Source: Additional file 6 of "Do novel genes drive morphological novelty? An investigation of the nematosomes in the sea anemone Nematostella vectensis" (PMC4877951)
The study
Nematosomes are small free-floating masses of cells, many of them cnidocytes (stinging cells), that circulate in the body cavity of this sea anemone and are also found in the jelly of its egg masses. The authors test ideas about their function, examine their cell types and sequence their transcripts. In one assay, recently hatched brine shrimp (Artemia salina) are put in a small glass dish with isolated live nematosomes.

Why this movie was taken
It is the control for that assay. The dish holds only 1/3X filtered seawater, with no nematosomes, and recently hatched brine shrimp are introduced into it. It was recorded with a Canon digital camera on a Zeiss Discovery dissecting microscope. Single view, no fluorescent marker or stain; colours are those of the camera image. No clock, scale bar or labels are seen in the first and last frames, and the frame interval is not stated; many frames in the file are repeats. The paper does not identify the pale specks or bright patches in the dish.

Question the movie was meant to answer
How do the brine shrimp behave in 1/3X filtered seawater alone, over the time filmed?

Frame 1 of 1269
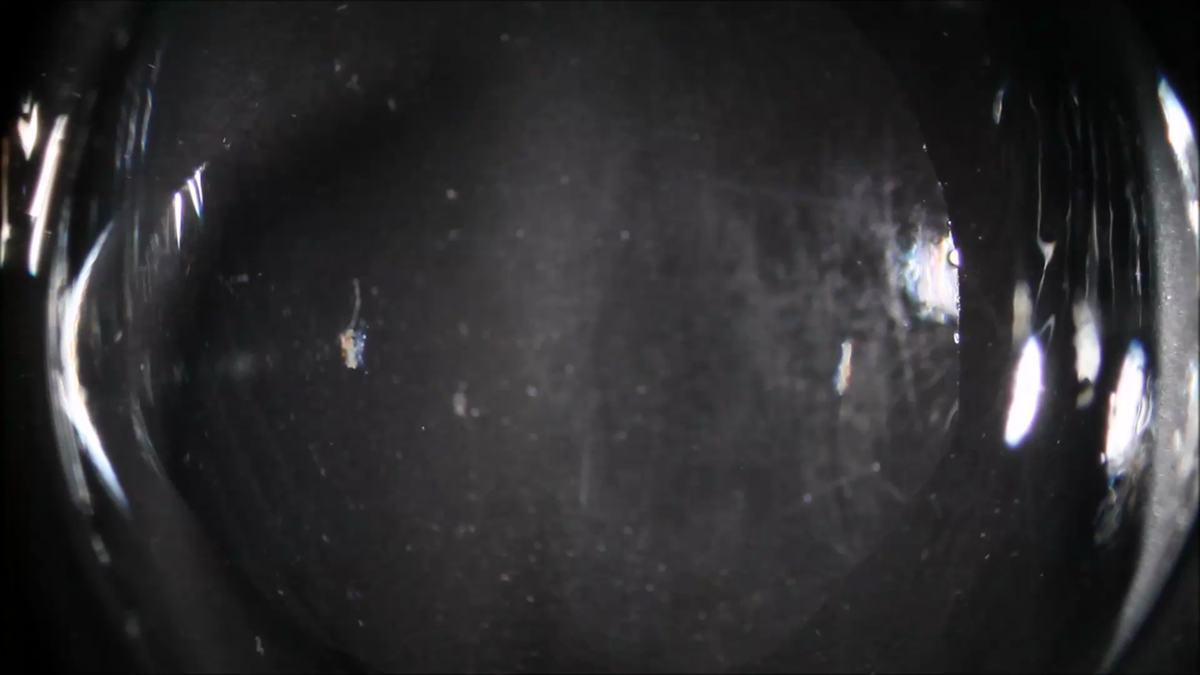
The system is a newly hatched brine shrimp, *Artemia salina*, in diluted seawater with no stinging cells present. At this stage the animal is a nauplius, typically about half a millimetre long and living on yolk. From other work, it swims by rhythmic strokes of its large second antennae, and a single median eye helps steer it, often toward light. *Artemia* larvae also regulate their internal salt, partly through a gland on the back of the neck, so 1/3X seawater, the brackish medium suited to *Nematostella*, should be tolerable for a short assay.

That tolerance is what the control tests. In the companion assay, nematosome cnidocytes could fire their capsules on contact, and probably snare or poison the shrimp. If shrimp keep swimming here, dilution, handling and the dish alone cannot explain a loss of movement there.

At the start, I can identify no shrimp with confidence: none of the pale specks shows a clear nauplius body or antennae, and the bright patches are probably reflections. The animals may not have been added yet, or may be too small to resolve among the specks. One still cannot separate a swimmer from inert particles; sustained, self-directed movement in later frames would.

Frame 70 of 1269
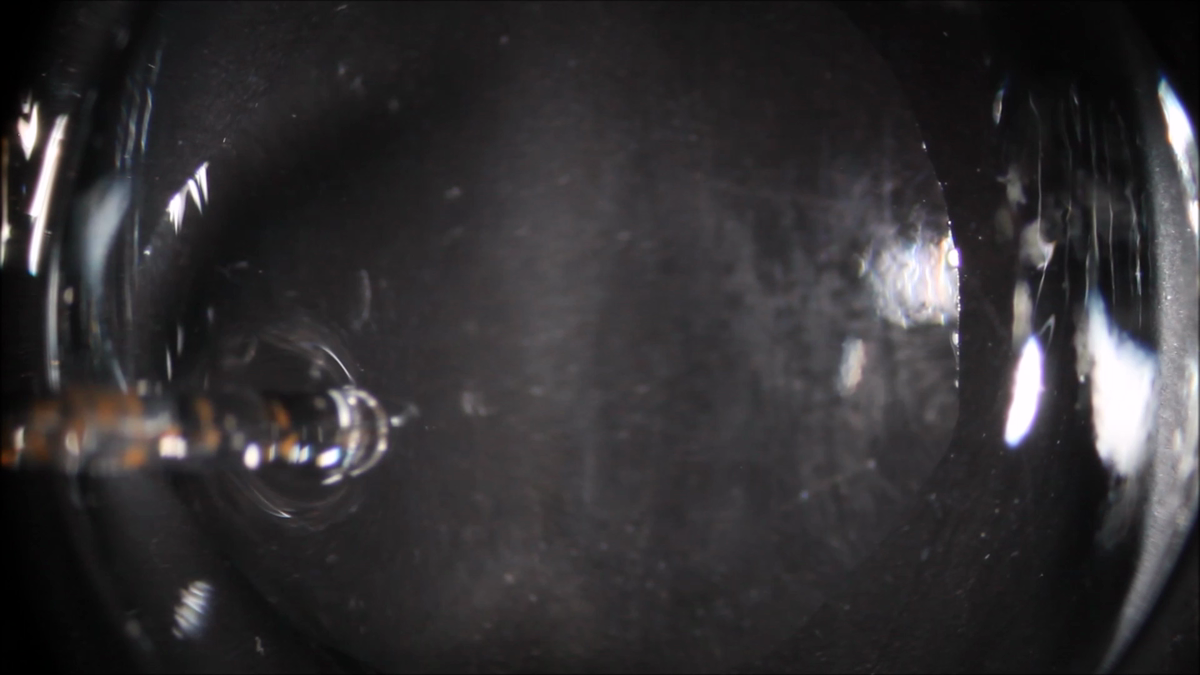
The brine shrimp are probably being delivered now: a pipette comes in over the dish wall carrying several pigmented bodies, most likely a crowded batch of *Artemia* nauplii. Newly hatched nauplii are strongly tinted by carotenoids, chiefly canthaxanthin, stored with the yolk they live on, which would explain why these bodies stand out from the pale specks. Limbs are too blurred to confirm identity, and I cannot separate swimming inside the pipette from the pipette's own motion.

By the end of the interval the tip appears to have reached the water, since curved ripples surround it and reflections across the dish distort. I see no nauplius clearly free of the tip, so swimming in 1/3X seawater cannot yet be judged. This supports the earlier option that the animals had not been added, and the specks already present are probably inert. Movement just after release may be partly pipette flow, so later strokes and turns will be better evidence of swimming.

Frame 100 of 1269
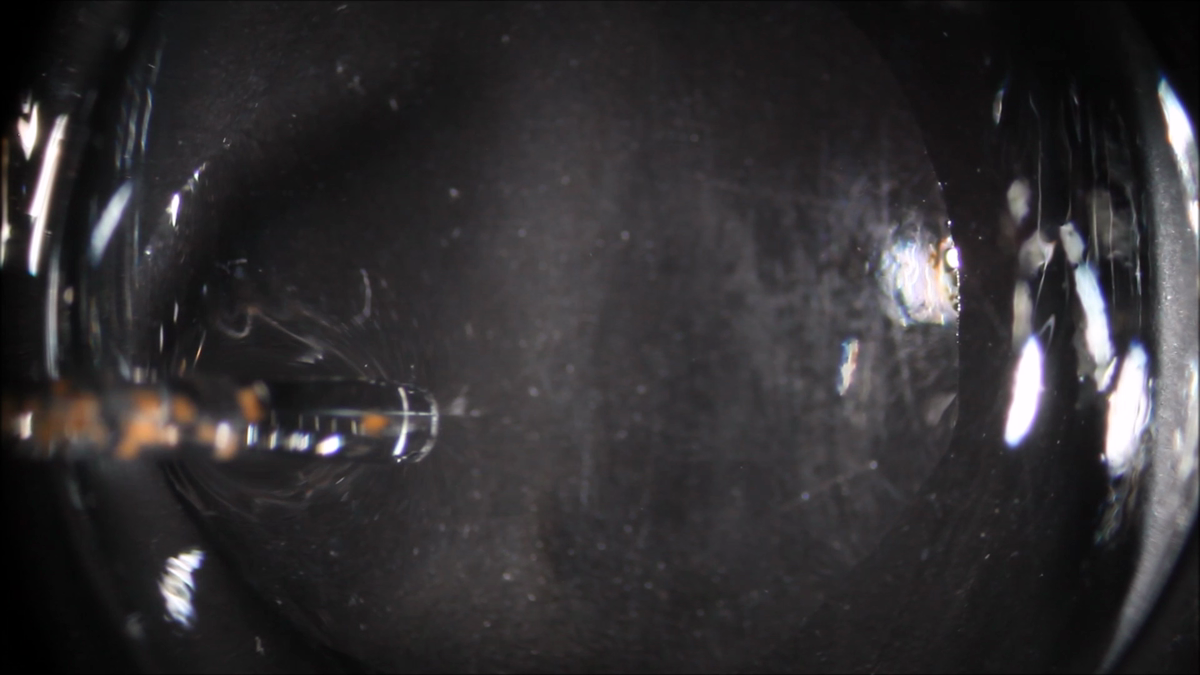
The nauplii are being carried by flow in the pipette, first back from the tip and then forward again, and none is clearly free in the dish yet. The pigmented bodies near the tip vanish from the visible bore as the pipette settles into the water, with none appearing outside, so they were probably drawn back by capillary rise or released suction rather than expelled. From about frame 85 they return and advance toward the opening.

The pipette is now nearly still, so this motion belongs to its contents. The shared direction and timing point to gentle expulsion; antennal strokes may contribute but cannot be resolved. One body leads the group close to the opening, as expected if fluid runs fastest along the bore's centre, though an actively swimming nauplius could also get ahead.

If dish water was drawn in, the leading animals may already be meeting dilute seawater, but their swimming response cannot yet be judged.

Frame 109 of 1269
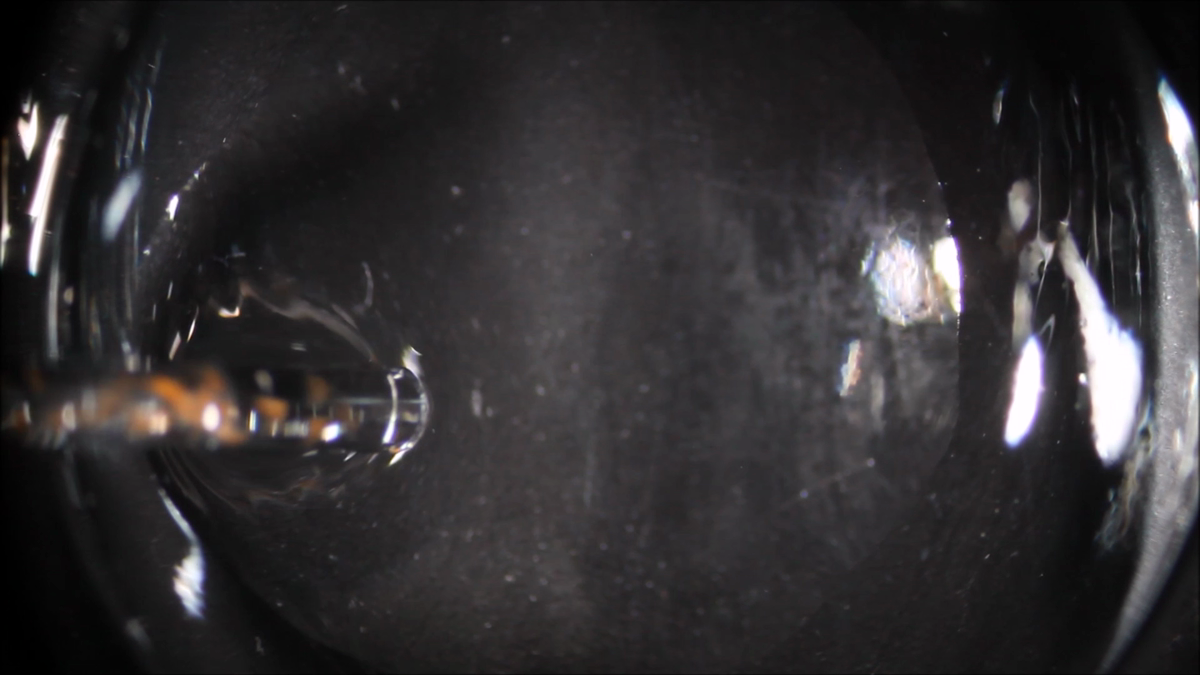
The first nauplius has been carried to the mouth of the pipette, with the crowd following behind it, but none is seen in the dish yet. By frame 103 the leading body lies between the two bright edges of the glass tip, lingers there touching the outer edge to frame 106, and is no longer distinct by frame 109. It is never seen beyond that outer edge, so it is probably hidden behind the bright rim or held at the opening, where flow has paused; release out of view is possible but unsupported.

The foremost followers also hold nearly still while the leader lingers, then move up together by frame 109. That shared stop and start favours gentle, pulsed expulsion over independent swimming. Some bodies change outline, which could be the curved glass, tumbling in the flow or limb strokes; blur prevents a choice. The response to 1/3X seawater therefore remains untested.

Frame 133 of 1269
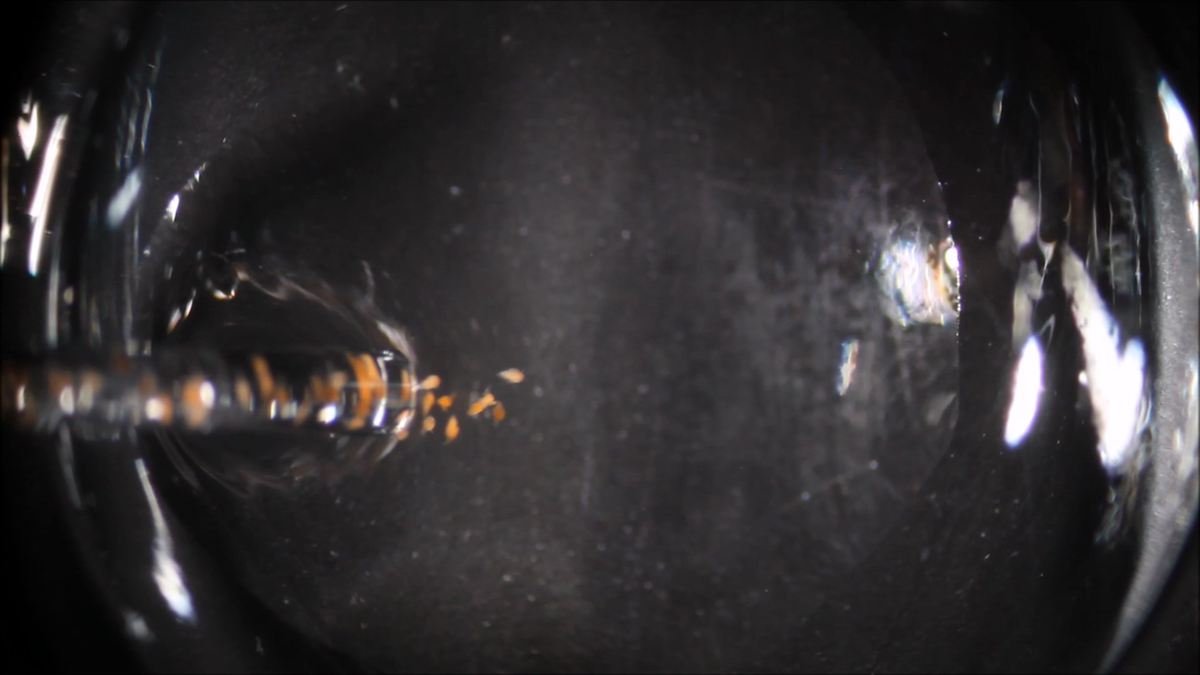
The nauplii are now clearly entering the 1/3X seawater. Bodies straddle the pipette rim by about frame 118, and eight or nine lie beyond it by frame 133. Outside the glass they are separate, compact and tapered, which fits yolk-filled nauplii, and the leader shows fine forked projections at its broad end, probably its limbs. The tall bands inside the bore are probably stretched by the curved glass, which weakens tumbling or limb strokes as explanations for the earlier outline changes.

Expulsion probably still drives most of the motion: the crowd advances together, and the released animals leave along the pipette's axis. The leading animal, which travels broad end first, slows step by step from frame 118 to 130 and then gains ground again by 133 as the next group emerges. Slowing fits a weak jet that spreads and fades, and the late gain fits a fresh pulse, though its own antennal strokes could add to it. The others fan out at different angles, through shear or perhaps swimming. Paths that diverge after the flow fades would show swimming.

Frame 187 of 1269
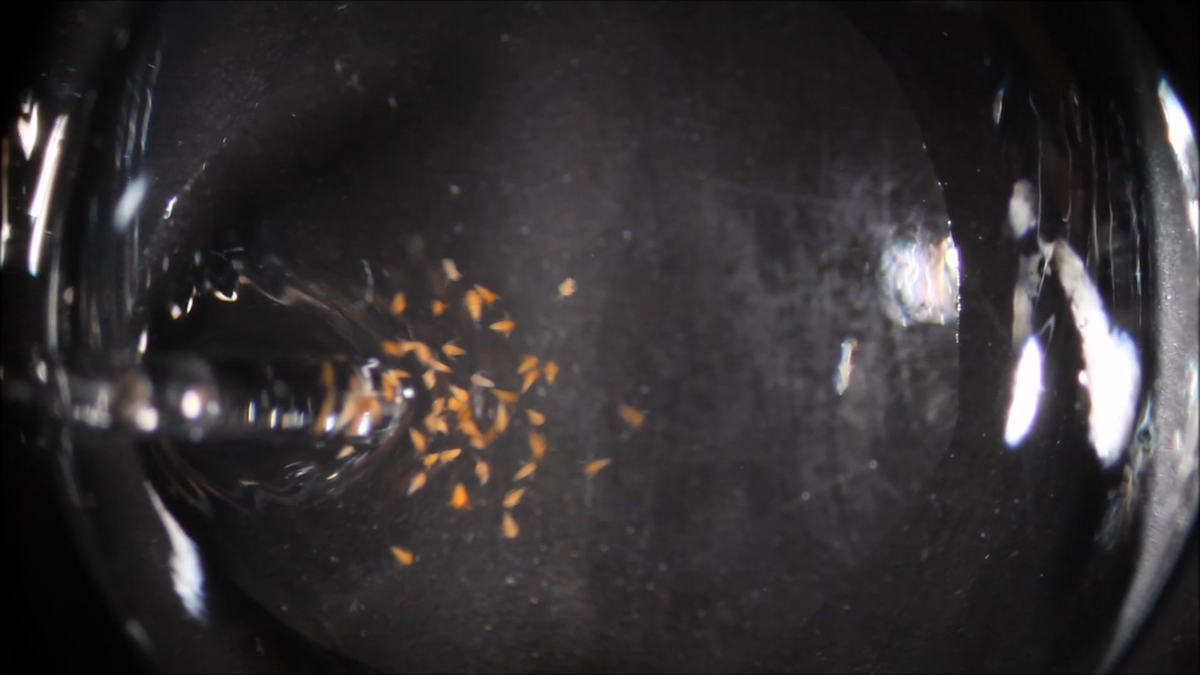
The nauplii are probably now swimming in the 1/3X seawater. The animal that led the jet veers sideways by frame 169, then curves back toward the crowd by frame 187, while another continues ahead near the axis. A third appears beside and slightly behind the rim by frame 160, then seems to curve forward again. Most bodies that can be measured between frames 154 and 178 move broad end first, as expected if the second antennae near the head pull them; the sample is small, and flow could align some.

Expulsion still supplies the crowd in pulses. The bore clears near its tip around frame 160, then a second batch emerges, leaving roughly forty animals outside. Flow still moves them as a group at times: between frames 178 and 181 the crowd shifts together toward the tip, some of it by over half a body length. Otherwise they point in many directions and spread. Each has a broad end and a tapered end, some with short projections at the broad end, probably the second antennae. None has obviously become immobile, but exposure has been brief.

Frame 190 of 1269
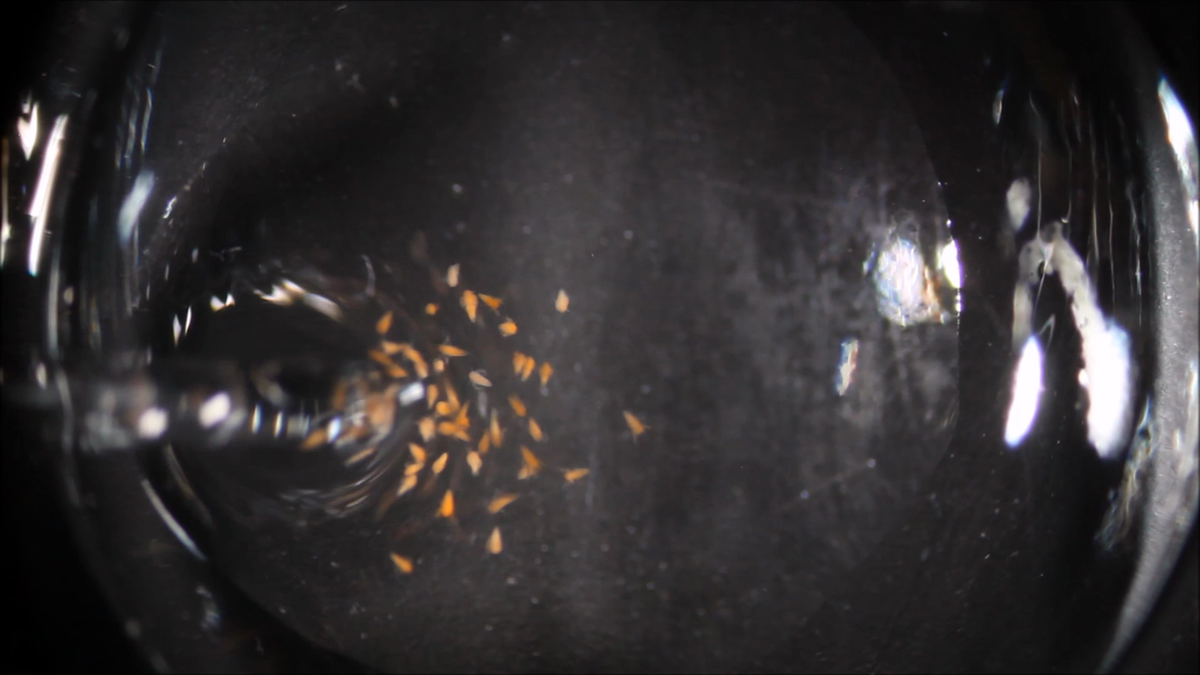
The nauplii are being stirred again as the pipette shifts in the water, with some probably also swimming. Many animals near the tip drift back toward it and slightly to one side together, while the pipette and its water surface move and blur. That shared direction over three frames favours disturbed water, perhaps the start of withdrawal.

Active strokes may add to it. One animal beyond the crowd moves clearly back toward it, while its neighbour, the farthest out, shifts slightly away. Several drifting animals also travel broad end first, as expected when the second antennae near the head pull a nauplius forward, though flow could carry them that way by chance.

This disturbance weakens my use of earlier turns as evidence of swimming, since pipette flow could have made some of them. Motion in 1/3X seawater can be judged fairly only after the pipette leaves and the water settles.

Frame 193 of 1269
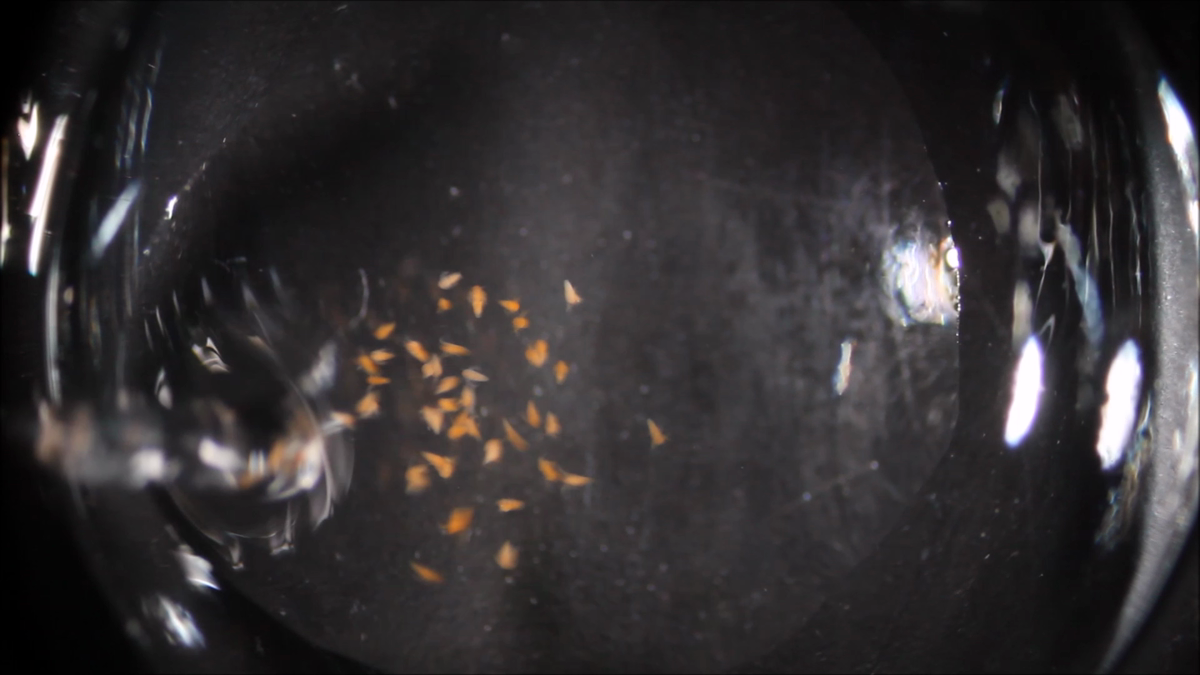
The nauplii are now being pushed away from the pipette together as it pulls back toward the dish wall, so this motion is probably flow rather than the start of swimming. Between frames 190 and 193 the crowd reverses its earlier drift toward the tip and shifts outward by about half a body length, with the animals farthest out moving most, close to a whole body length. Those on the two flanks also fan apart. The small specks on the dish move much less, so the shift is not just a moved camera.

A water surface recoiling from the withdrawing glass could drive such a shared push; that cause is a guess. Antennal strokes may add to it, since single bodies also change heading, and the farthest animal turns as it moves. They cannot be separated from the flow here.

Some pigmented bodies remain at the pipette tip, either still inside or caught at its meniscus, so delivery may be incomplete. The released animals show no obvious loss of movement in 1/3X seawater, but the water has not yet settled.

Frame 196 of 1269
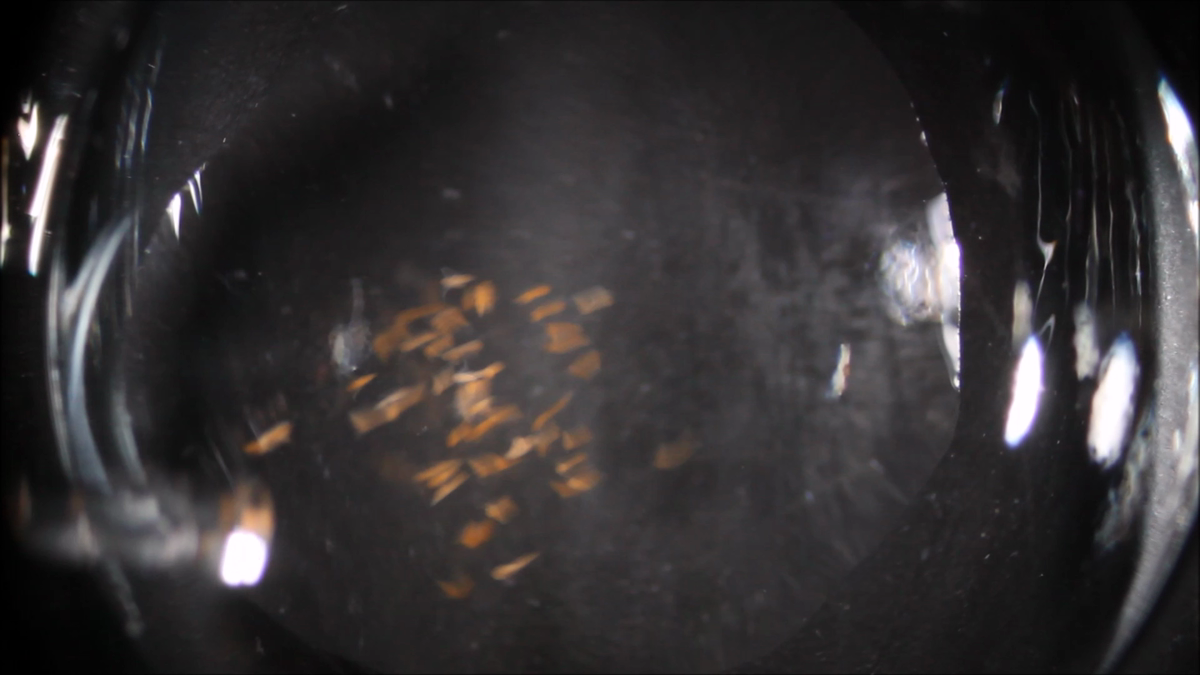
The nauplii are being jolted together as the pipette breaks from the water, so this movement is probably flow and ripples rather than swimming. The curved water surface around the tip has collapsed, and most bodies are smeared along nearly the same slant, which independent antennal strokes would not produce. The bright patch near the far wall stays in place, so a shaken camera is unlikely, and a fixed pale object beside the crowd is blurred as well, so part of the smear is the rippled surface bending their images. The crowd also ends farther from the tip, by roughly half a body length, which continues the outward push at frame 193.

A two-toned streak now lies alone between the crowd and the tip. It is probably two overlapping nauplii rather than one, pulled back by the departing meniscus or released late. Pigmented bodies remain at the tip, so some animals are probably leaving with the last drop.

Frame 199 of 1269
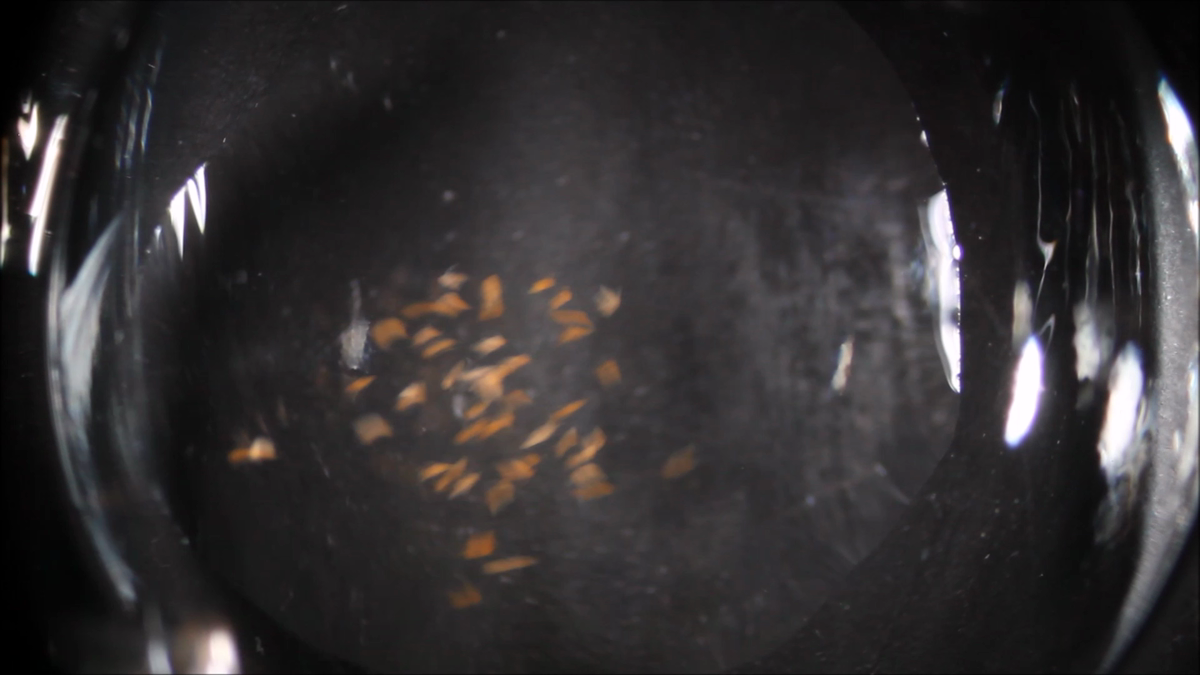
The nauplii are now left on their own in the 1/3X seawater, but ripples from the pipette's exit probably still shape most of what they appear to do. The tip has cleared the water and is leaving over the dish wall. About forty animals stay in a loose cluster, so withdrawal did not pull the group away. Pigment at the tip is now too blurred to show whether any left with it.

The shared slanted smear has broken up into bodies of many orientations, as expected once the common jolt fades. The lone streak near the pipette's path now shows two touching bodies, one paler than the other, so at least two nauplii were left there. The crowd still moves outward together by about half a body length, so flow has not stopped. Antennal strokes could add to this, but reflections at the far wall are still changing shape and many bodies look oddly angular. The fixed pale object, which cannot swim, is blurred in the same way, so the uneven surface is bending what lies below it. Swimming therefore remains unproven.

